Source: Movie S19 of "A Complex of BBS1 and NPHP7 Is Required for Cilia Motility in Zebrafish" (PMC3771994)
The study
The authors inject zebrafish embryos at the 1-cell stage with morpholinos (MO, antisense oligonucleotides that reduce a gene's product) against bbs1, nphp7.2 or both, and examine development, the pronephros (embryonic kidney) and its cilia.

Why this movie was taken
It belongs to a set comparing control, single-knockdown and combined-knockdown embryos at a constant total MO dose. This embryo received nphp7.2 MO (0.1 mM) plus control MO (0.2 mM); p53 MO was co-injected to limit nonspecific effects. The posterior part of the pronephric tubule is filmed live by confocal microscopy at 55 hours post-fertilization. The line Tg(βact:Arl13b-GFP) labels cilia with GFP, shown here in grey (bright = GFP). Embryos were treated with BDM to remove interfering signal from blood flow and mounted in agarose. Single panel; 30 frames per second, replayed in real time; 60 frames, so about 2 s if none were dropped. No printed clock. Scale bar 10 µm. Which way the cloaca lies is not stated.

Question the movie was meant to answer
How, if at all, do cilia in the posterior pronephric tubule move after this dose of nphp7.2 MO?

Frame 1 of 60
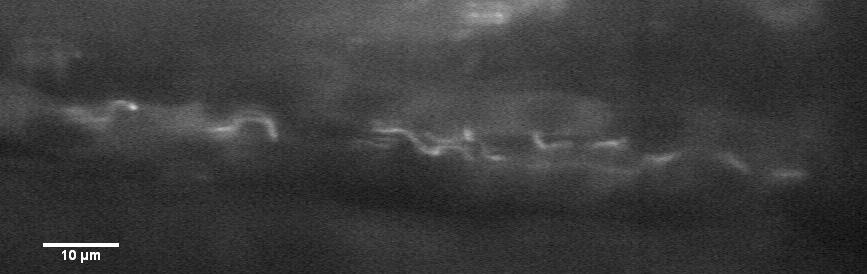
The pronephric tubule is a narrow epithelial duct whose cells extend cilia into the lumen. In zebrafish, the posterior cells mostly carry single motile cilia: axonemal dyneins slide microtubule doublets against each other, bends travel from base to tip, and the beating helps drive fluid toward the cloaca. Arl13b-GFP marks the ciliary membrane, so it reports where each cilium lies and how it is bent, not the flow itself. NPHP7 encodes GLIS2, a zinc-finger transcription factor, so its knockdown would probably affect motility indirectly, through gene expression or tubule integrity. BDM blocks muscle myosin and stops the heartbeat, so any rapid bending should come from the cilia rather than from the pulse.

At this moment, the tubule still bears cilia after nphp7.2 MO. They lie mainly along the duct's axis, as expected in a narrow lumen. One arches into a hook, and near the middle a sinuous profile spans about 15 µm, though it may be overlapping cilia. Shorter segments farther along are probably cilia partly outside the focal plane, so their lengths cannot be judged. The curves fit bends caught mid-beat, but a stalled or passively bent cilium could look the same; only the following frames can show whether these bends travel.

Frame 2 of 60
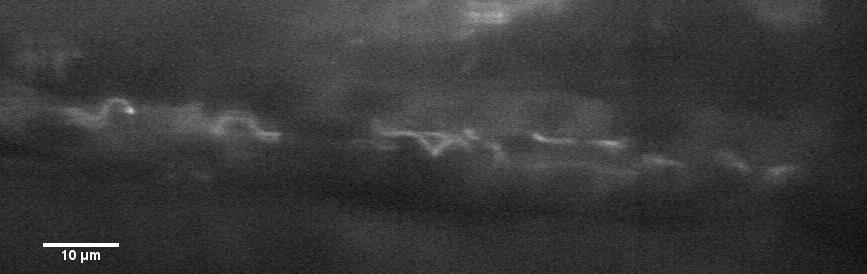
The cilia are actively bending after nphp7.2 knockdown: several change shape within one frame, about 33 ms, while the surrounding tissue stays in place. The hooked cilium's downturned end now lies along the duct, and its arch sits roughly 2 µm farther toward the neighbour with the bright spot. A shift in bend position fits dynein-driven bending better than a stiff cilium swaying, and fixed tissue argues against embryo movement. Beating neighbours could still push some cilia passively.

Other cilia change too: the one bent into an L has flattened, and the arch beside the bright spot is rounder. The sinuous profile has become a straighter line with a V beneath it, which makes overlapping cilia more likely than one long cilium.

Normal pronephric cilia are reported to beat near 20 Hz, so 30 frames per second leaves only one or two samples per beat. The arch's apparent direction therefore need not be the wave's true direction, and frequency or normality cannot yet be judged.

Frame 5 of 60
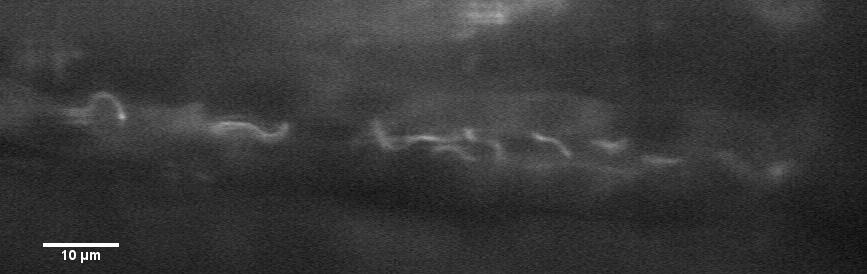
The cilia are beating repetitively after nphp7.2 knockdown. Over this 100 ms the hooked cilium switches from an arch to a flattened S with an upturned end, back to an arch and to an S again, so its shape nearly recurs every two frames. The simplest reading is about 15 beats per second, though higher multiples would look alike. Its trough lies closer to the free end at the second S than at the first; if the base is at the opposite end, this fits base-to-tip propagation slightly faster than 15 Hz. Such reversal of curvature within the cilium strengthens the case for active, dynein-driven bending over passive pushing.

Its neighbour with the bright spot behaves differently: its arch widens and creeps about 2 µm away from that spot. This may be slow bending, or a beat just under 30 Hz sampled almost once per cycle, which would make the wave seem to run backward.

The L-shaped cilium also flips between frames, without repeating exactly. Neighbouring cilia therefore seem not to share one rhythm, but whether that is abnormal needs the control.

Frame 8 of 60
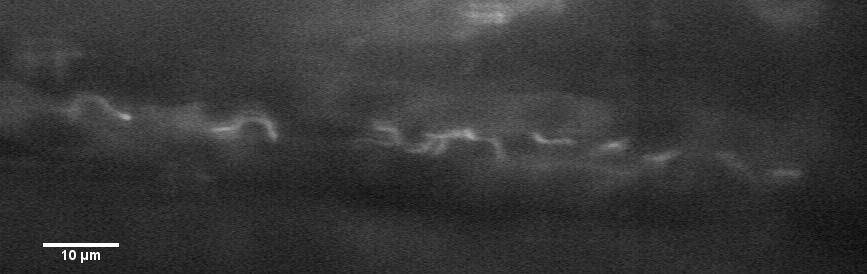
The cilia keep beating, each with its own pattern. The hooked cilium is arched in all three new frames: its first and third arches nearly match, but the broad arch between them no longer shows the upturned end of the earlier S. That trough has apparently run off the free end, and the later arch lies slightly nearer that end, so the beat still fits a base-to-tip wave a little above 15 Hz, or an alias of it.

The neighbour's arch creeps about 2 µm farther from its bright spot. The spot itself shifts by about 0.5 µm here, after nearly 2 µm since the first frame, so it is probably the free tip, and the backward-looking wave is then better explained by undersampling a beat near 30 Hz than by slow bending.

The L-shaped cilium keeps one end fixed, probably its base, while the rest sweeps from an L to nearly flat. Beside the central cluster, a drooping cilium barely changes; it may be immotile, or sampled once per beat.

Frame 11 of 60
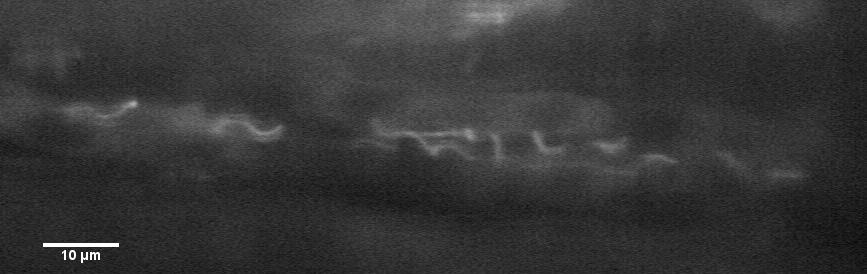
The cilia keep bending actively, and the one with the bright spot now shows a full reversal of curvature. Over 100 ms its arch gives way to a trough, which shifts toward the presumed base as the spot swings almost 2 µm across the lumen. That supports the spot being the free tip. The smooth reversal fits a beat a few hertz below 30 Hz, sampled nearly once per cycle; a real beat of about 5 Hz or less remains possible, and would be slow for this tubule.

The hooked cilium alternates S, arch, S, again suggesting roughly 15 Hz or an alias. However, its arch now sits about 2 µm nearer the presumed base than two frames earlier, so my earlier inference of a steady rate slightly above 15 Hz was too precise; its beat may vary.

The L-shaped cilium still pivots around one end. The drooping cilium stands across the duct with only its lower end changing, so it is either barely motile or undersampled. The farthest cilium shrinks to a spot for one frame, probably by bending out of the focal plane.

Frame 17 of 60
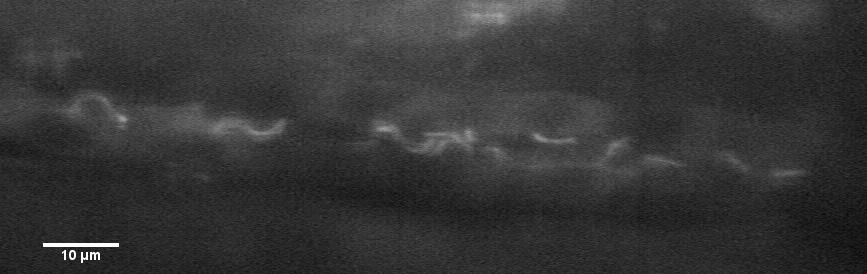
The cilia keep beating, and their timing is now clearer. The cilium with the bright tip goes from a trough to a small arch near its tip, which then grows and creeps toward the presumed base over about 130 ms. With the earlier notes, its shapes recur roughly every 11–12 frames. That fits either a real beat of about 2.5 Hz with a tip-to-base wave, or, more probably, a normal base-to-tip wave at about 27–28 Hz seen as an alias.

The hooked cilium breaks its two-frame alternation: two upturned shapes, two arches, then three upturned shapes. Its bends shift toward the base between similar shapes, so my 15 Hz reading no longer holds; a beat nearer 20–25 Hz, or a variable one, is likelier. The L-shaped cilium alternates until it stays flat twice; irregular beating or uneven frame timing could explain this.

The drooping cilium now leans along the duct, so it is not rigidly stalled, though crowded neighbours could be pushing it.

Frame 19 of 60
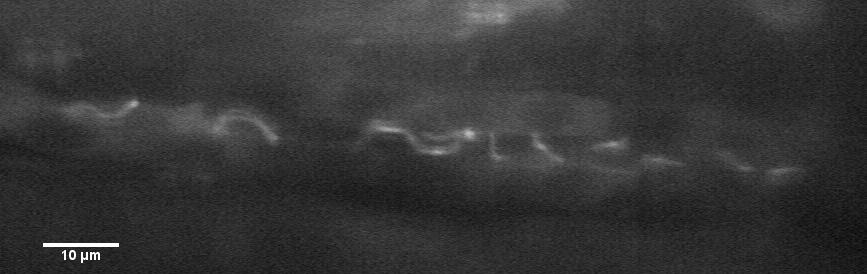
The cilia keep generating alternating bends after nphp7.2 knockdown. The hooked cilium goes from an S with an upturned end, to the opposite S, to one broad arch. If bends run base to tip, the arch near its presumed base has moved about 5–6 µm in one frame, some two-thirds of its roughly 8 µm wavelength. That suggests about 20 Hz, within the reported normal range; about 10 Hz with the wave running backward would give the same pictures.

The bright-tipped cilium loses its arch and forms a trough in about 67 ms, as its tip swings nearly 2 µm across the lumen. A trough has thus returned about 8–9 frames after the last, sooner than the 11–12 frames of the cycle before, so the beat is now nearer 26–27 Hz, or variable.

The drooping cilium stands across the duct again. Its recovery shows repeated movement but cannot separate weak beating from pushing. The L-shaped cilium stays flat once more, then slants about its fixed end.

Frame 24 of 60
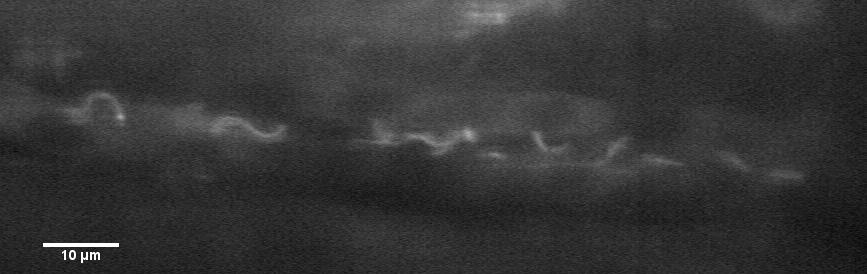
The axonemes keep propagating bends after nphp7.2 knockdown. The bright-tipped cilium repeats its sequence: the trough persists one frame, a small arch appears near the tip, then it grows taller and creeps toward the presumed base over 100 ms. This stage recurs about 8–9 frames after its last appearance, supporting a beat near 26–27 Hz seen as an alias, though a real beat of 3–4 Hz with a backward wave would look the same.

The hooked cilium shows nearly the same broad arch three frames apart, as 20 Hz predicts, but the shapes between do not repeat at that interval. If its bends run base to tip, their steps are unequal and average nearer 17 Hz, so my 20 Hz estimate was too firm. Its neighbour's smooth progression makes strongly uneven frame timing less likely, leaving a variable beat or bending out of focus.

The drooping cilium swings from across the duct to lie along it and stays there for about three frames, slower than its neighbours unless undersampled.

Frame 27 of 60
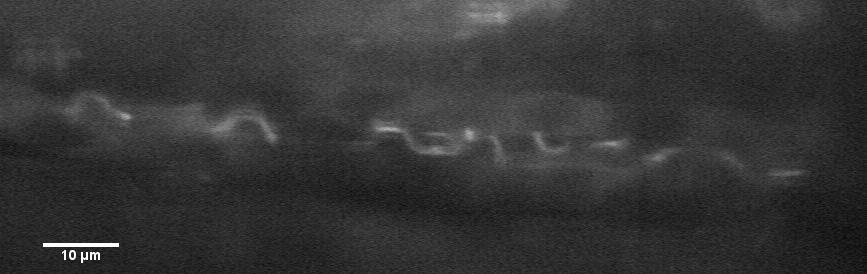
Dynein-driven beating continues after nphp7.2 knockdown, but the hooked cilium does not advance evenly. It flips from one S to the opposite S, then forms a broad arch. If bends run base to tip, each of those two steps moves the arch about 5 µm, near 0.6 of a wavelength, or roughly 18 Hz. It then keeps almost the same arch for another frame while other cilia change, so a duplicated frame is unlikely: it either hesitated or completed nearly a whole beat in 33 ms. A variable beat is the simplest explanation.

The bright-tipped cilium's arch flattens and creeps about 1.5 µm toward the presumed base, as its slow or aliased cycle predicts.

The drooping cilium swings back from along the duct to across it over 100 ms. It has now stood across at frames 11, 19 and 27, so my suggestion of weak, passive movement looks less likely: an eight-frame recurrence fits regular beating near 4 Hz, or near 26 Hz undersampled, though rhythmic pushing by neighbours is still possible.

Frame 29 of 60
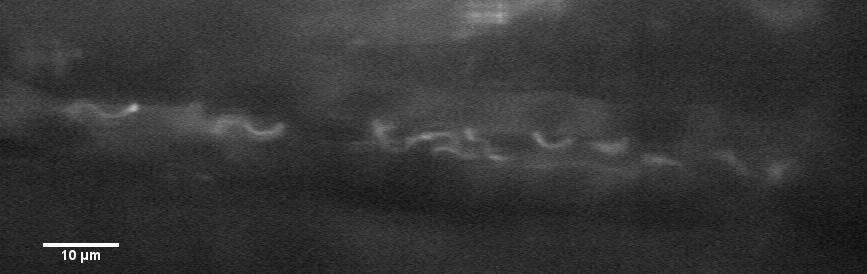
The axonemes keep beating after nphp7.2 knockdown, and the hooked cilium's apparent pause now looks like undersampling. Its arch barely changes at first, then drifts about 1.5 µm toward the presumed base as the free end turns up into an S. A stalled cilium would not shift this way, so my hesitation reading is less likely. If bends run base to tip, it completed about 80% of a beat in that last interval, near 25 Hz, against roughly 18 Hz just before. A slow backward wave would look the same.

The bright-tipped cilium flattens and forms a trough about ten frames after its last one, fitting a beat near 27 Hz, or near 3 Hz if truly slow. The L-shaped cilium straightens and curves again about its fixed end, while the drooping cilium stands across the duct for another frame, then seems to fold along it.

In the central cluster, the merged profile separates into two stacked arches, which supports at least two cilia sharing the lumen there. Their crowding leaves room for mechanical coupling.

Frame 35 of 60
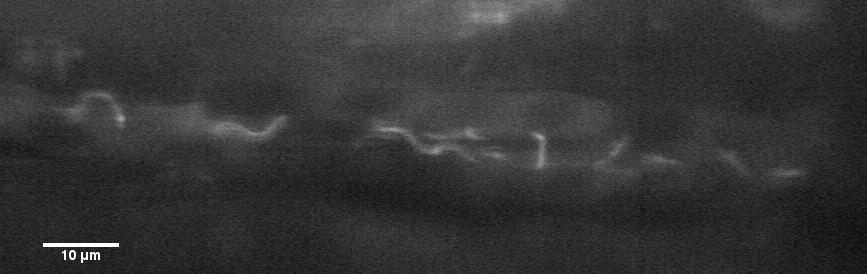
The cilia keep propagating bends after nphp7.2 knockdown, and two neighbours now stand across the duct in turn. The drooping cilium lies along the duct, rises until it stands across it at frame 33, about five to six frames after it last stood, and has folded flat again 67 ms later. The L-shaped cilium then straightens across the lumen at frame 35 while its base stays fixed. The drooping cilium's cycle has therefore shortened from the earlier eight or nine frames, fitting a beat drifting from near 26–27 to about 24–25 Hz seen as an alias, or a slower real beat speeding up from about 3–4 to 5–6 Hz.

The bright-tipped cilium passes from a trough to a small arch near its tip, which grows and moves toward the presumed base as the tip drops nearly 2 µm across the lumen. The hooked cilium holds almost the same S for three frames, flips to the opposite S, returns, forms an arch whose end points down, then returns again.

Two of the far cilia, one on each side of a faint slanted one, change tilt together at frames 32 and 34. Similar beat rates or coupling through the fluid could explain this. Uneven frame timing is a weaker explanation, because it should also make the smoothly changing bright-tipped cilium jump.

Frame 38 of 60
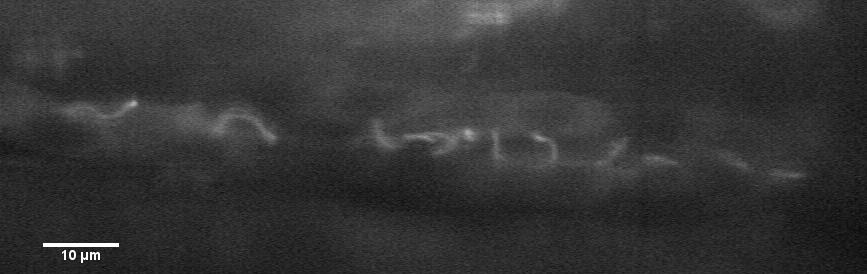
The cilia keep beating, and the hooked cilium now progresses smoothly instead of flipping. As its trough drifts toward the presumed base, a new arch appears at the free end, grows, and moves baseward by about 2 µm, then 3–4 µm, until it spans most of the cilium. If bends really run base to tip, the beat slows from about 26 to 18 Hz; a slower backward wave would look the same. One cilium can thus show both the flipping and the smooth pattern as its sampled rate drifts.

The bright-tipped cilium lowers its arch and forms a trough, its tip crossing about 2 µm of the lumen, about nine frames after the last.

Next to the central cluster, the drooping cilium rises from lying along the duct to standing across it, four to five frames after it stood at frame 33, which fits a beat near 23–24 Hz, or 6–7 Hz. Its L-shaped neighbour changes shape every frame. The two far cilia that tilt briefly do so in different frames, which argues against tight synchrony.

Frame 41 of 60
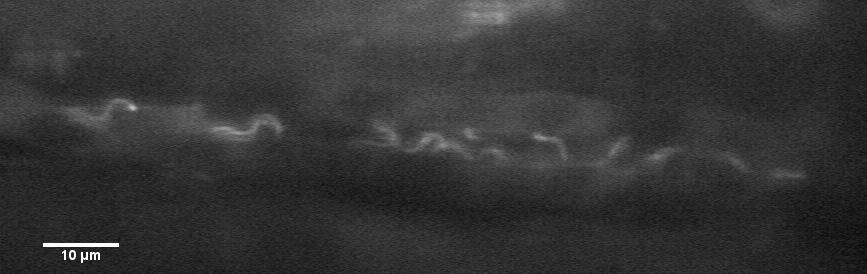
The axonemes keep making new bends after nphp7.2 knockdown, but the hooked cilium again advances unevenly. Its broad arch flattens with little displacement, then the free end turns up. The resulting trough appears about 3.5 µm closer to the presumed base in the next frame, with a new arch behind it at the free end. If bends really run base to tip, these intervals imply nearly 30, then about 26, then 17 Hz, so the slowing I described at frame 38 was not a lasting trend. Within-cycle variation, out-of-plane bending or a slower backward wave remain possible.

The bright-tipped cilium holds its trough for one frame, then raises a small arch near the tip, as in earlier cycles.

The cilium upright beside the cluster folds down within 33 ms. Its neighbour keeps one end fixed, probably its base, and goes from hook to L to nearly flat, then back to a hook. This three-frame recurrence fits 20 Hz, or 10 Hz. Farther along, a slanted cilium has barely changed for about ten frames. It was swinging between flat and steep up to frame 30, so it is probably being sampled close to once per beat rather than stalled.

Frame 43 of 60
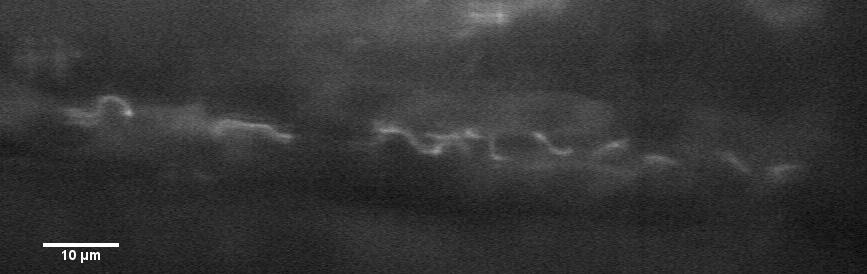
Dynein-driven bending continues after nphp7.2 knockdown, and the L-shaped cilium beyond the central cluster now shows it clearly. One end, probably its base, stays within about 0.5 µm while the rest changes from a downturned hook to the opposite curve, then to a shallower one. A passively pushed cilium would be less likely to reverse curvature so sharply.

The hooked cilium again advances in unequal steps: the new arch near its free end flattens almost in place, then appears as a broad arch 3–4 µm nearer the presumed base as the free end straightens. If bends run base to tip, that implies nearly 30 Hz, then roughly 15–19 Hz. The bright-tipped cilium's arch grows and creeps smoothly baseward by about 1 µm, fitting its aliased or slow cycle.

The cilium beside the cluster stands up within 33 ms and stays across the duct for both frames, about five frames after it last stood, so its cycle stays shorter than the earlier eight or nine frames. The next slanted cilium pivots to a lower tilt, arguing against a stall there, while a fainter one near the far end keeps its tilt and changes only in which part is in focus.

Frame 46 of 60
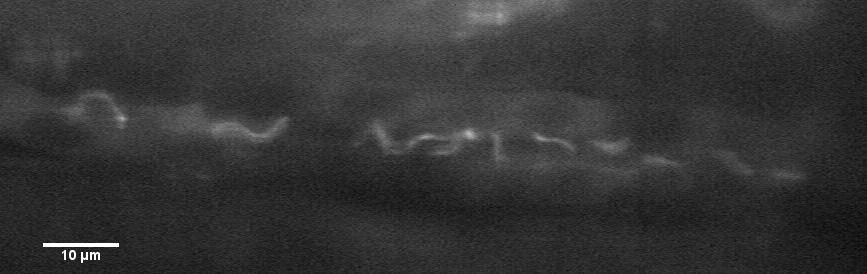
The cilia keep bending under their own power after nphp7.2 knockdown, and the one beside the cluster repeats its cycle faster than before. It stands across the duct, folds along it within 33 ms, partly rises, and stands again at frame 46. It first stood up at frame 42, so it returns after about four frames, which fits about 22–23 Hz, or 7–8 Hz.

The bright-tipped cilium widens its arch smoothly, the crest creeping about 2 µm toward the presumed base, as its aliased or slow cycle predicts. The hooked cilium remains uneven: its arch reappears near the free end, then lies about 3.5 µm baseward, then shifts only about 1 µm more as the tip turns up. If bends run base to tip, the last two steps imply about 17, then 25 Hz.

In the cluster, one end bends into a steep trough while two strands separate, supporting overlapping cilia. The faint slanted cilium near the far end keeps its tilt, but its in-focus stretch runs outward along it over these frames. It is therefore probably bending, mainly across the focal plane, rather than stalled.

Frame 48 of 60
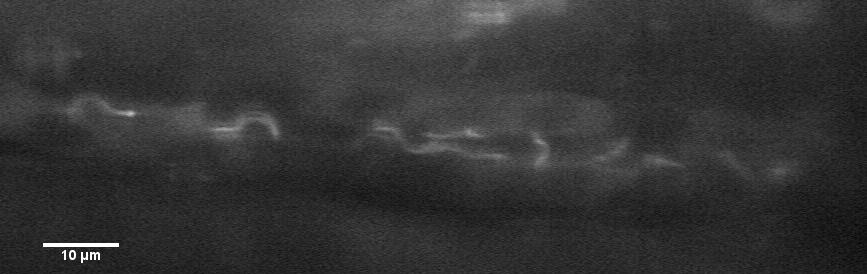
The cilia keep reversing their bends after nphp7.2 knockdown, and the L-shaped one past the cluster does so most sharply. With one end, probably its base, fixed, it goes from nearly flat along the duct to curled across it within 33 ms, then holds that curve for another frame. Such a tight bend near a fixed end fits dynein-driven bending better than passive pushing.

The hooked cilium holds its upturned S, then flips to an arch with a downturned tip. If bends run base to tip, that implies nearly 30 Hz, then about 15–17 Hz, again uneven. The bright-tipped cilium's arch creeps about 1 µm toward the presumed base while its tip flattens, continuing its smooth cycle.

The cilium beside the cluster stays upright at frame 47 and is folded along the duct by frame 48. It also stood for two frames at 42–43 and then folded, so its roughly four-frame cycle continues. The faint slanted cilium near the far end dims as it partly leaves focus, while its farther neighbour tilts, then shrinks to a blurred spot, probably also leaving focus.

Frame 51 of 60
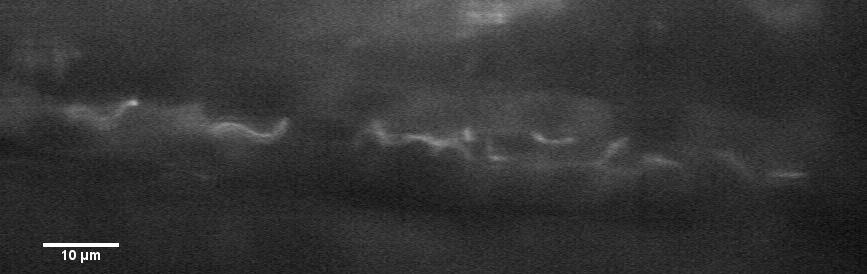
The cilia keep propagating bends after nphp7.2 knockdown, and several now change smoothly. The hooked cilium's arch shifts about 2.5 µm toward the presumed base, then only about 0.5 µm per frame, while a trough takes shape at the upturning free end. If bends run base to tip, the sampled rate rises from about 21 to nearly 30 Hz; a slow backward wave would look the same.

The bright-tipped cilium gives up its arch and forms a trough, its tip crossing about 1.5 µm of the lumen. This comes about 12 frames after the trough at frame 38, not nine, so my steady 26–27 Hz was too narrow: its beat varies, reaching perhaps 27–28 Hz, or about 2.5 Hz if truly slow.

The L-shaped cilium holds its curl for one frame, then unbends along the duct about its fixed end over 67 ms. The farthest cilium returns from a blurred spot to a line, supporting my view that it had bent out of focus. In the cluster, the strands change configuration every frame.

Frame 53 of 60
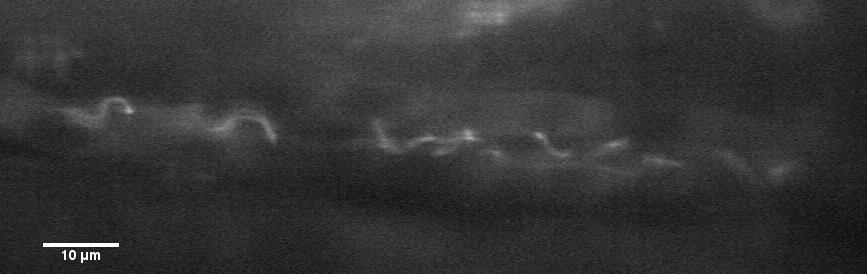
The cilia keep beating after nphp7.2 knockdown, and the hooked cilium builds and passes on a new bend in large steps. A new arch forms at its free end, then lies about 3 µm nearer the presumed base a frame later, while the tip swings almost 3 µm across the lumen. If bends run base to tip, both steps imply roughly 17–21 Hz; a backward wave near 9–13 Hz would look the same. Its doubled outline at frame 52 probably reflects movement during the exposure.

The bright-tipped cilium raises its small arch about 11 frames after the last, supporting the slight revision to 27–28 Hz, or 2–3 Hz if slow. With its base still, the L-shaped cilium reverses curvature and returns, while the cilium beside the cluster finishes folding along the duct.

The faint slanted cilium near the far end is dim and holds its pose here. Its in-focus stretch ran along it repeatedly earlier, most recently at frames 44–46, so it is probably beating weakly or mostly across the focal plane, with a rate near a multiple of 30 Hz or a slow one, rather than immotile.

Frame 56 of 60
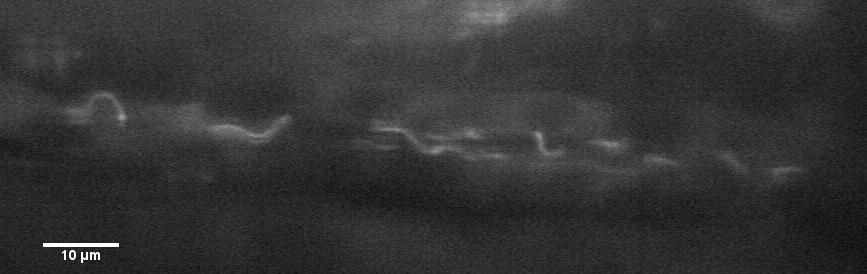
Dynein-driven beating continues after nphp7.2 knockdown, and the hooked cilium has returned to the two-frame alternation it showed at the start: arch, upturned S, arch, upturned S. Each shape recurs about 1 µm nearer the presumed base, so if bends run base to tip it beats near 13–14 Hz here, below the rate of the previous interval. A backward wave near 16–17 Hz would look the same. My frame 17 rejection of roughly 15 Hz therefore holds for the whole recording but not for every stretch; the rate seems to vary.

The bright-tipped cilium again grows its arch and creeps it baseward by nearly 2 µm, then almost holds, continuing its smooth cycle. About its fixed end, the L-shaped cilium swings across the duct, flattens, and hooks again, while the one beside the cluster rises for two frames and folds, about four frames after it last stood. The farthest cilium returns from a blurred spot to a line. The faint slanted one keeps its tilt but brightens toward its near end as part of it returns to focus.

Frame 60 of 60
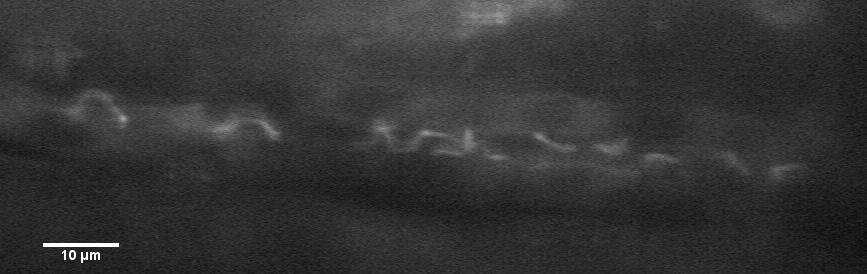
The cilia are still beating as the recording ends. The hooked cilium goes upturned S, arch, upturned S, arch, but its second arch forms about 2.5 µm nearer the free end, then shifts only about 0.5 µm back. If bends run base to tip, the rate rises from about 14 to 20 Hz, then nearly 30 Hz. The bright-tipped cilium's arch hardly changes from frame to frame, widening and creeping about 1.5 µm baseward in all, so its apparent cycle has slowed: the beat is now near 28–29 Hz, or about 1.5 Hz if truly slow. The L-shaped cilium unfolds around its fixed end, then curves the opposite way.

The drooping cilium beside the cluster stands across the duct at frames 58–59, again about four frames after the last time, and folds at frame 60. The nearby end of the cluster lengthens across the lumen as it folds, so a second cilium moves there about 4 µm away.

After this nphp7.2 MO dose, the visible cilia thus remain motile, bending repeatedly with no sign of a general dynein failure. Even the faint slanted cilium brightens and shifts focus along its length, though it moves least. Sampling at 30 frames per second leaves true rates ambiguous, fluid flow is not visible, and mild slowing or irregularity can be judged only against the control.

